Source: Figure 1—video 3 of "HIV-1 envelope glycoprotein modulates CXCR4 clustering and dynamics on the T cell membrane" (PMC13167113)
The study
The authors use single-particle tracking in TIRF microscopy to examine how CXCR4 is arranged and moves on the surface of CD4+ T cells exposed to HIV-1 envelope proteins, compared with its natural ligand CXCL12.

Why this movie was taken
It is the X4-gp120 condition of a three-movie set (fibronectin alone, plus CXCL12, plus recombinant X4-gp120). A live Jurkat cell with endogenous CD4 but no endogenous CXCR4 (JKCD4+X4-), transiently transfected with CXCR4-AcGFP, sits on glass coated with fibronectin and X4-gp120. The caption also mentions DMSO, without explanation. Green spots are CXCR4-AcGFP particles at the membrane near the glass; a spot may hold one or several receptors, and its intensity is used to estimate how many. Single panel, 37 °C, evanescent field depth 90 nm. Acquired and displayed at 10.2 frames/s; the file seems to repeat frames (750 frames). No clock is printed. Scale bar 3 µm.

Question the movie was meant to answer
How do CXCR4 particles move, and how bright are individual spots, on a cell in contact with X4-gp120?

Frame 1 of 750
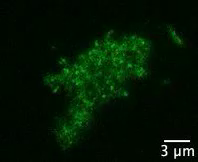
This Jurkat T cell is pressing its underside onto glass carrying fibronectin, which its integrins can grip, and X4-gp120, the HIV-1 envelope subunit. In other work, gp120 binds CD4 first, changes shape, and then engages CXCR4, a seven-helix G-protein-coupled receptor that normally senses CXCL12 and directs migration. Because the cell lacks endogenous CXCR4, essentially all its receptor should be the transfected AcGFP fusion, so spot brightness can serve as a guide to receptor number. The experiment asks whether the viral ligand changes how receptors group and how freely they diffuse.

The cell is already attached and so already exposed to gp120; this is not a pre-stimulation baseline. Its contact is irregular, about 13 µm across, with short lobes and a long extension, suggesting uneven adhesion or spreading. CXCR4 is spread throughout this contact as dense, fine speckle, with scattered brighter spots both inside and near the edges. Those spots may hold several receptors, but crowded neighbours closer than the diffraction limit, or membrane lying nearer the glass, would also look brighter. A separate elongated patch is either another contact of this cell or part of a neighbour. One frame cannot reveal mobility.

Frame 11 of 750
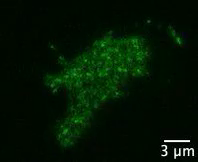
CXCR4 is reshuffling within a contact that mostly holds its shape. In roughly half a second, allowing for repeated frames, most of the fine speckle across the cell's underside rearranges, while the lobes and long extension stay put, so cell movement cannot explain the change. Lateral diffusion probably contributes, but cannot be the whole cause. In other resting Jurkat cells mobile CXCR4 has a median diffusion coefficient near 0.02 µm²/s [PMC11383527], which would carry a receptor about 0.1 µm between successive images and 0.2 µm in this time. Most of the pattern is already lost from one image to the next, so AcGFP blinking, noise and video compression must add to it.

Few of the first bright spots persist. One at the contact's lower margin dims almost at once, whereas a spot near the end of the long extension keeps returning to the same place and may hold receptors that move little. Isolated spots beyond the edge brighten in nearly fixed positions, probably small protrusions or membrane fragments settling deeper into the evanescent field, though receptors arriving there would look the same. No progressive clustering or cell-wide arrest by gp120 is apparent yet.

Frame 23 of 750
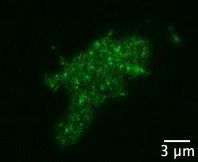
CXCR4 keeps mixing across the underside over the next half second or so, but one region behaves differently from the rest. Along the lower margin of the broad upper lobe, bright receptor signal recurs throughout the interval, changing in shape and strength, and ends as a band about 2 µm long. Elsewhere, bright spots in the body and at the neck of the long extension mostly come and go between successive images. Receptors at that margin are probably trapped or resupplied locally, perhaps in a fold or closely adherent strip of membrane. gp120-linked clusters held there would look similar, and the elongated form appears only in the last image, so it may not be stable.

The isolated spots outside the contact flicker repeatedly in place, so the earlier suggestion that they were settling onto the glass is not supported; blinking or small vertical membrane movements fit better. The separate elongated patch dims early and remains weaker. The main contact barely changes, and receptor motion has not visibly slowed.

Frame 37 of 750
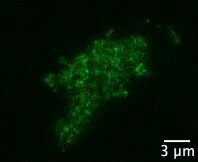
CXCR4 keeps exchanging across the underside over about 0.7 s, and the bright band beneath the upper lobe proves short-lived. Its elongated form breaks up almost at once, yet receptor signal stays locally strong and ends as a compact cluster near the lobe's outer corner. The place therefore outlasts any particular arrangement of receptors, which fits a membrane fold or close adhesion that receptors pass through better than one rigid gp120-linked aggregate. Small clusters forming and dispersing there remain possible.

A second such site lies at the pointed corner lower on the same side of the cell. Receptor signal there is weak at first, then forms a short bar just over 1 µm long with a bright end. This is probably a thin edge protrusion dipping deeper into the evanescent field, though local receptor accumulation would look alike.

The separate patch flares in a single image but is slightly dimmer by the end, so its overall loss continues. The spot near the end of the long extension is still in place, while other interior spots turn over between images and no cell-wide arrest is visible.

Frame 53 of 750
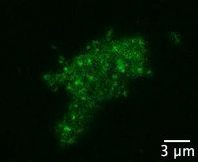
CXCR4 keeps reshuffling over about 0.8 s, and its signal now strengthens in a new place: a patch roughly 1.5 µm long inside the base of the broad upper lobe. The patch is weak or absent for the first half of the interval, then faint, and clearly brightest at the end. It is too large to be one diffraction-limited cluster, and typical diffusion would hardly gather receptors from far across the cell this quickly. More probably a piece of membrane dips closer to the glass or a receptor-bearing vesicle comes into the evanescent field, though local crowding and compression may contribute. It needs to last to count as clustering.

The compact cluster at the lobe's outer corner disperses almost at once, leaving weaker, shifting spots, which argues against a stable gp120-held aggregate. The lower pointed corner also fades. Near the end of the long extension, by contrast, one receptor spot has now kept nearly the same place since the recording began, about 2.5 s. A slow-moving receptor group, a pit, a docked vesicle or a small adhesion would all fit. The body's bolder spots are conspicuous only at the end, so they do not yet show receptors grouping or slowing.

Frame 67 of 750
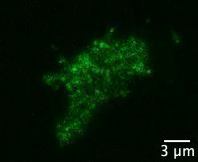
CXCR4 disperses from the patch at the base of the upper lobe, so that patch was not a lasting cluster. It breaks into smaller spots almost at once and cannot be picked out by the middle of this roughly 0.7 s interval, while the surrounding lobe keeps its shape. A brief membrane dip toward the glass or a vesicle passing through the evanescent field still fits; receptors held together by gp120 should have persisted longer. The body's bolder spots fade too.

Receptor signal ends strongest along the opposite upper flank, in a group of spots spanning about 3 µm, with a separate compact patch at the nearby edge. Both stand out only at the end, so shifting membrane height or chance crowding is as likely as new grouping. The lobe's outer corner brightens again, supporting a recurrent close contact there. A thin protrusion on the upper edge, probably a microvillus or filopodium, persists but changes length and brightness. Most receptors show no visible arrest; the spot near the end of the long extension, still in place and at its brightest so far, is the exception.

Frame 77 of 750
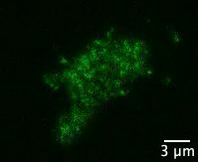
CXCR4 keeps redistributing over about half a second, and the strong signal on the upper flank behaves like a property of the place rather than of lasting clusters. Its distinct spots blur into a smoother bright patch almost at once, then become speckle and new spots, yet the flank stays relatively bright throughout. Membrane held closer to the glass, with receptors moving through it, probably explains this better than fixed gp120-linked aggregates, although locally high receptor density would look similar. The compact patch at the nearby edge is gone almost immediately.

A bright interior spot, somewhat under 1 µm across, appears late and is lost by the end; so brief a signal could be a vesicle, a membrane dip or chance crowding, and cannot establish receptor grouping. The lower pointed corner signals as a short bar, fades, then regains a bright spot, supporting a recurrent thin contact. A small spot just outside the upper lobe's outer corner persists, perhaps on a protrusion. The overall contact holds its shape, with no cell-wide arrest visible.

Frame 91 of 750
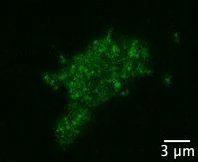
CXCR4 now forms a bright spot that, unlike many earlier interior spots, holds its place. It lies about 1 µm inside the lower pointed corner, where signal was modest at the start and then weak. It appears abruptly about midway through this roughly 0.7 s interval and stays within about its own width for the last third of a second or so. A receptor-bearing vesicle arriving near the membrane, or a small adhesion, probably explains so sudden an onset. Several receptors held together by gp120 would look similar, but at about 0.8 µm the spot is too broad to be read as one cluster, and it has not yet lasted long.

A small rounded patch of CXCR4 also rises steadily on the bare glass beyond the upper lobe's outer corner, probably a protrusion or fragment of membrane coming down into the evanescent field. The lower body dims early while the upper flank stays bright, then regains speckle until the two are more even. Such a broad, fast swing suggests membrane height changing over an intact contact, rather than receptors crossing the cell. A ring of signal in the upper lobe is fleeting, and most of the speckle still turns over without visible arrest.

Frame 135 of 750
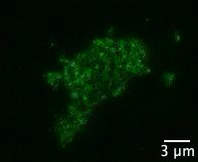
CXCR4 loses the bright spot near the lower pointed corner, so it was a transient structure rather than a lasting cluster. The spot stays for roughly another 0.7 s of this 2.2 s interval, shifting about 0.3 µm, then is gone from one image to the next, giving a lifetime of just over 1 s. A vesicle visiting the membrane or a short-lived close contact still fits. A gp120-held group that dispersed or left the surface is not excluded, though bleaching alone would not explain losing so broad a spot while its surroundings stay bright.

Receptor signal then moves to the corner's edge as a thin bar, ending as a short patch slightly further inward, which supports a recurrent edge contact. Beyond the upper lobe, the small rounded patch roughly doubles in CXCR4 signal above background and grows to over 1 µm across. So steady a gain fits membrane settling onto the glass and widening its contact; whether it belongs to this cell cannot be seen. The lower central body stays relatively dim after the spot disappears, perhaps because its membrane lifted slightly. Near the end of the long extension one receptor spot remains near its earlier site, having crept a fraction of a micrometre toward the body, while finer speckle keeps turning over.

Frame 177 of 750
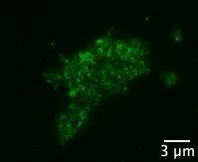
CXCR4 signal now stays strong at the base of the short side lobe, while the lobe itself weakens. Receptors brighten at this base about 0.7 s into the roughly 2.1 s interval, remain prominent for another 0.7 s or so, then largely fade. The bright area keeps changing form, so membrane drawn closer to the glass, with receptors moving through it, explains it better than a rigid gp120-linked aggregate. The side lobe dims early and stays weaker, probably because its membrane lifts slightly; fewer receptors there would look the same.

Outside the main contact, CXCR4 signal in the elongated patch rises by about half within roughly half a second and stays up, which bleaching cannot explain and a membrane piece settling closer to the glass can. The rounded patch brightens further early on and then levels off. Along the upper flank, receptor signal appears as a small spot, later as a band, and finally as a patch about 1.5 µm wide, with duller phases between. This supports recurrent close contact, although local receptor crowding remains possible. The final patch is too broad to count as one cluster. The main outline holds, with no visible cell-wide arrest.

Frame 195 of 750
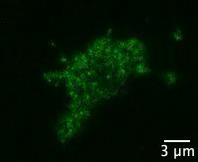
CXCR4 signal in the short side lobe recovers over about 0.9 s, ending as a speckled bar joined to the body. Its earlier weakening was therefore reversible, which fits membrane lifting and resettling, although receptors flowing back in remain possible. The patch on the upper flank loses its compact form almost at once and becomes loose speckle, so it was not a lasting cluster.

The middle of the body dims progressively, by about a quarter, while signal stays stronger along the upper flank and the side nearest the side lobe. The membrane is probably arched slightly away from the glass there, held down mainly at its periphery; fewer central receptors would look similar. One small spot stands out in this dim area late on and stays within a few tenths of a micrometre, too briefly to show confinement. The upper lobe's outer corner brightens again, supporting a recurrent close contact. Finer speckle still turns over without visible arrest.

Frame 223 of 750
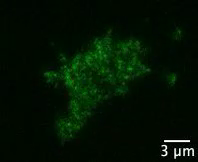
CXCR4 stays dense around the contact's rim while the dim central zone shifts over about 1.4 s, supporting a flexible underside that arches and resettles. Signal over the centre evens out early, then weakens toward the lower margin, and late on a dark furrow crosses the mid-body before partly refilling. Receptors would need to cross micrometres in fractions of a second to do this by diffusion, so changing membrane height is likelier, though compression smooths dim areas. The small spot in the centre is lost early, giving no evidence of confinement.

Near the end of the long extension, two receptor spots about 1 µm apart stand out from about 0.4 s on and keep their places through the rest of the interval. The inner one continues the spot present there since the start, which has crept about 0.8 µm toward the body in 11 s. This is the best local confinement so far; gp120-held receptors, a pit, a docked vesicle or an adhesion sliding with the retracting membrane would all fit.

The base of the side lobe brightens repeatedly and ends as a streak, consistent with recurrent close contact. On the upper flank, a patch under 1 µm wide recurs near one position for roughly 0.7 s, then disperses. Finer speckle still turns over without cell-wide arrest.

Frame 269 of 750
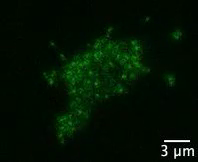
CXCR4 at the base of the side lobe concentrates and then spreads out over about 2.3 s, again suggesting a temporary close contact. Receptor signal there changes form, peaks midway as a patch over 1 µm wide, weakens, partly returns, and finally disperses. The bridge to the side lobe then dims while the lobe's tip stays visible, probably because membrane between the two attachments lifts; receptors leaving the bridge would look similar.

Near the end of the long extension the inner receptor spot stays put for the whole interval, within about 0.2 µm, so local confinement continues there. In the dim lower body, a small receptor spot occupies almost the same place in the last two views, about 0.6 s apart. This could be a confined receptor group, possibly gp120-linked, but another particle may have replaced it. Several other spots stand out there only at the end, partly because their surroundings are dim.

Two spots recur outside the upper flank in line with it, probably along a thin protrusion. The separate elongated patch fluctuates and ends brighter, which bleaching cannot explain. No cell-wide arrest is visible.

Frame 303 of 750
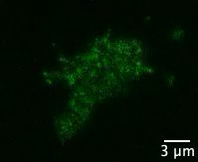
CXCR4 signal returns only partly to the bridge between body and side lobe. It recovers about two thirds of what it had lost within roughly 0.4 s, then flickers and ends low again in this roughly 1.7 s interval. The connection is therefore not cut but unsteady, as expected if its membrane rises and settles; receptors moving along the bridge could contribute.

The small spot in the lower body, which I suggested might be a confined and possibly gp120-linked group, is no longer distinguishable by the next view, as are its bold neighbours. It therefore gives no support for lasting arrest. The spot near the end of the long extension does remain, though it weakens toward the end. A dark furrow crosses the mid-body about halfway through, then softens, again suggesting the underside flexes.

At the upper lobe's outer corner, receptor signal sharpens into a short bar, fades, and ends as spots reaching the tip, supporting a recurrent contact along a thin protrusion. The long extension, lower body and separate patches end dimmer; photobleaching may contribute, but these regions have dimmed and recovered before. Finer speckle still turns over without cell-wide arrest.

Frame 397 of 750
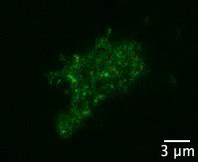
The Jurkat cell is losing some outlying contacts over this roughly 4.6 s interval. At the upper lobe's outer corner, the thin protrusion carries CXCR4 for the first half, then shortens and is almost gone by the end. The tip of the long extension also becomes blunter, losing somewhat under 1 µm. Retraction or lifting out of the evanescent field would explain both. The elongated separate patch fades in steps and stays faint for the last 1.5 s or so, and the rounded one then drops by about half; bleaching may contribute there, but the main body remains bright.

One CXCR4 spot becomes fixed while this happens. It appears on the body's margin between the side lobe and the long extension about 3 s into the interval and keeps its place to the end, some 1.7 s. The older spot near the end of the extension meanwhile fades after a life of some 15 s or more. Other discrete spots, in the neck, mid-body and a streak about 1 µm long at the base of the side lobe, stand out mainly in the last view, where dim gaps open around them. Grouping by gp120 is possible, as are pits or adhesions, but most of these have yet to show that they last.

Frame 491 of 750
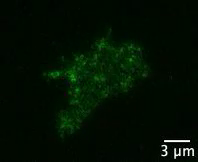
CXCR4 in a mid-body spot slides across the underside and then stops. The bold spot I discounted as appearing in a single view proves lasting: over about 2.4 s it travels some 1.2 µm toward the side lobe's base, at roughly 0.5 µm/s and almost without turning back. For the last 2 s it keeps to within about 0.2 µm, though it grows fainter and more diffuse. A receptor diffusing at the usual 0.02 µm²/s [PMC11383527] would typically cover only about 0.4 µm in the same time and without a fixed direction. Something therefore probably carries it: a vesicle moving along the cortex, actin flow pulling a receptor group, or a membrane fold shifting. Capture by gp120 on the glass could stop it, but so could a pit or docking site.

At the base of the side lobe CXCR4 stays prominent, lengthening early into a streak of about 2 µm along the body's edge. Part of that streak is the marginal spot, which keeps its place throughout. The side lobe narrows early from a splayed contact to a thin bar and stays so, probably because its margins lift or retract. The larger separate patch remains almost absent. Fine speckle still turns over, with no cell-wide arrest visible.

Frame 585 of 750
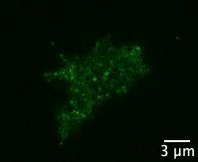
The mid-body CXCR4 spot, having stopped, now stays parked, which is the clearest sign so far of local confinement. After a weak start it sharpens within about half a second, then occupies the same position within about 0.2 µm in essentially every image of this roughly 4.6 s interval, brightening through the first 3 s and ending compact, about half a micrometre across. Dim bands open around it and refill while it remains, so regional membrane flexing alone cannot explain it. An immobile receptor group, possibly gp120-linked, fits, but a coated pit, docked vesicle or small adhesion could also hold receptors there. Gradual brightening would suit receptors being added or the structure settling nearer the glass.

It is not alone. The spot on the margin near the side lobe's base keeps its place, and another in the neck of the long extension appears about 0.7 s in and also stays to the end. Elsewhere fine speckle still turns over, so the arrest is local.

Receptor signal at the side lobe's base persists but breaks into speckle by the end, and the lobe itself opens again into several thin fingers, probably filopodia or retraction fibres. The long extension narrows toward its tip, probably as its margins lift or retract. A thin protrusion becomes clearer on the upper flank.

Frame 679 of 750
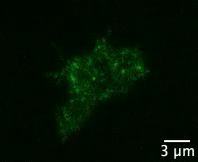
The mid-body CXCR4 spot stays confined without a break, which strengthens the case for a locally immobilised structure. It weakens by about a third twice, about 0.8 s and 2.7 s into this roughly 4.6 s interval, but never leaves its place, holding within about 0.2 µm; it has now been parked for some 11 s. The weaker moments could be small vertical movements or fluctuating fluorescence. Several receptors held by gp120 remain plausible, as do a coated pit, docked vesicle or adhesion that exchanges receptors. Its persistence as nearby membrane dims suggests local anchoring, but not a cell-wide effect: fine speckle still turns over.

The marginal spot near the side lobe's base also persists, whereas the one in the neck goes after about 1.5 s. In the upper lobe another spot holds within about 0.3 µm for roughly the last 2 s, so it too is briefly confined. At the base of the side lobe, receptors brighten into a band over 1 µm long, then spread into speckle as the lobe dims, again fitting membrane flexing. The cell's upper margin draws in by about 0.3 µm, continuing a slow retreat that leaves a narrow stump of attached membrane standing out. The long extension broadens again, so its earlier narrowing was reversible.

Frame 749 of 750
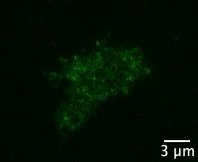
CXCR4 at the mid-body site stays in place to the end but fades, so the site probably loses receptors, bleaches or rises slightly. Over this roughly 3.4 s interval the spot keeps its position within about 0.2 µm, visible in almost every image, while its contrast falls by nearly half, faster than the cell around it dims. It has then been parked for about 15 s. An anchored gp120-linked group still fits, but so does a pit, adhesion or docked vesicle receiving different receptors. Its changing brightness prevents a reliable estimate of receptor number. The marginal spot near the side lobe's base also keeps its place, weakening late.

At the side lobe's base, receptors condense into a patch that grows to nearly 2 µm long about midway, then disperse within roughly 0.6 s, again fitting membrane flexing. The upper lobe's spot lasts about another second and is then lost, after some 3 s in all, so that confinement was temporary. Fine speckle still turns over at the end, without visible cell-wide arrest; testing for slower diffusion or larger groups requires tracks compared with the other conditions.

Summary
CXCR4 keeps exchanging across the underside of this attached Jurkat cell throughout the roughly 37 s recording, already exposed to gp120 when it starts. In other work, gp120 binds CD4 and then engages CXCR4. Most fine speckle changes between successive images, faster than usual CXCR4 diffusion (about 0.02 µm²/s in resting cells, PMC11383527), so blinking, noise and compression add to real movement.

A minority of spots behave differently and keep their places for many seconds. One near the end of the long extension lasts from the start to about 15 s, creeping nearly 1 µm toward the body. From about 18 s others park on the margin near the side lobe's base and in the neck. A mid-body spot slides 1.2 µm in about 2.4 s, stops at about 22 s and stays there to the end.

Larger bright areas form and disperse at recurrent sites: the upper flank (about 3–9 s), the upper lobe's outer corner and the side lobe's base. The cell probably flexes there, moving membrane in and out of the 90 nm evanescent field.

The contact slowly shrinks by about 15%: the upper margin draws in about 1.2 µm, mostly in the second half, and the extension's tip somewhat under 1 µm. CXCR4 signal falls by about a third, as in the fibronectin and CXCL12 movies, so mainly through photobleaching.

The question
The movie answers this partly. Most CXCR4 signal is mobile or rapidly fluctuating, and most broad patches disperse within about a second, including the spot of frames 83–105. But some receptor-bearing spots are immobile: the mid-body one stays within about 0.2 µm from about frame 447 to 749 without a break, brightening and then fading.

Averaged over about 7 s, strongly lasting spots number about 5 per 100 µm² at first and 11–18 later. The fibronectin cell shows 3–6 and the CXCL12 cell 20–26. That ordering would fit gp120 slowing some receptors, but these are single cells of different shape and brightness, and this one has no baseline before gp120. Dense spots, changing membrane height, dimming and compression prevent diffusion coefficients or receptor numbers being read by eye; tracks from many cells are needed.

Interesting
1. The mid-body spot moves one way at about 0.5 µm/s, then parks for some 15 s. The slide and stop are fairly certain, the cause is not: vesicle transport and docking, actin flow carrying a receptor group until gp120 or a pit holds it, or a shifting fold. Labelled gp120, CD4, clathrin and actin could identify it, and local bleaching would test receptor exchange.

2. The side lobe's base repeatedly concentrates CXCR4 signal, from about 7 s to the end. It may be an adhesion or membrane fold. Recurrence is fairly certain, the cause is not. A membrane dye imaged with CXCR4 would separate height from receptor density; labelled paxillin or talin would test adhesion.

3. A rounded patch over 1 µm wide emerges on bare glass beside the cell from about 3.5 s, peaks near 8 s, then declines and is nearly gone by about 20 s. It may be a protrusion landing and lifting, a neighbour or a membrane fragment. The change is clear, its origin unknown. Alternating TIRF with deeper imaging would show whether it connects to the cell.

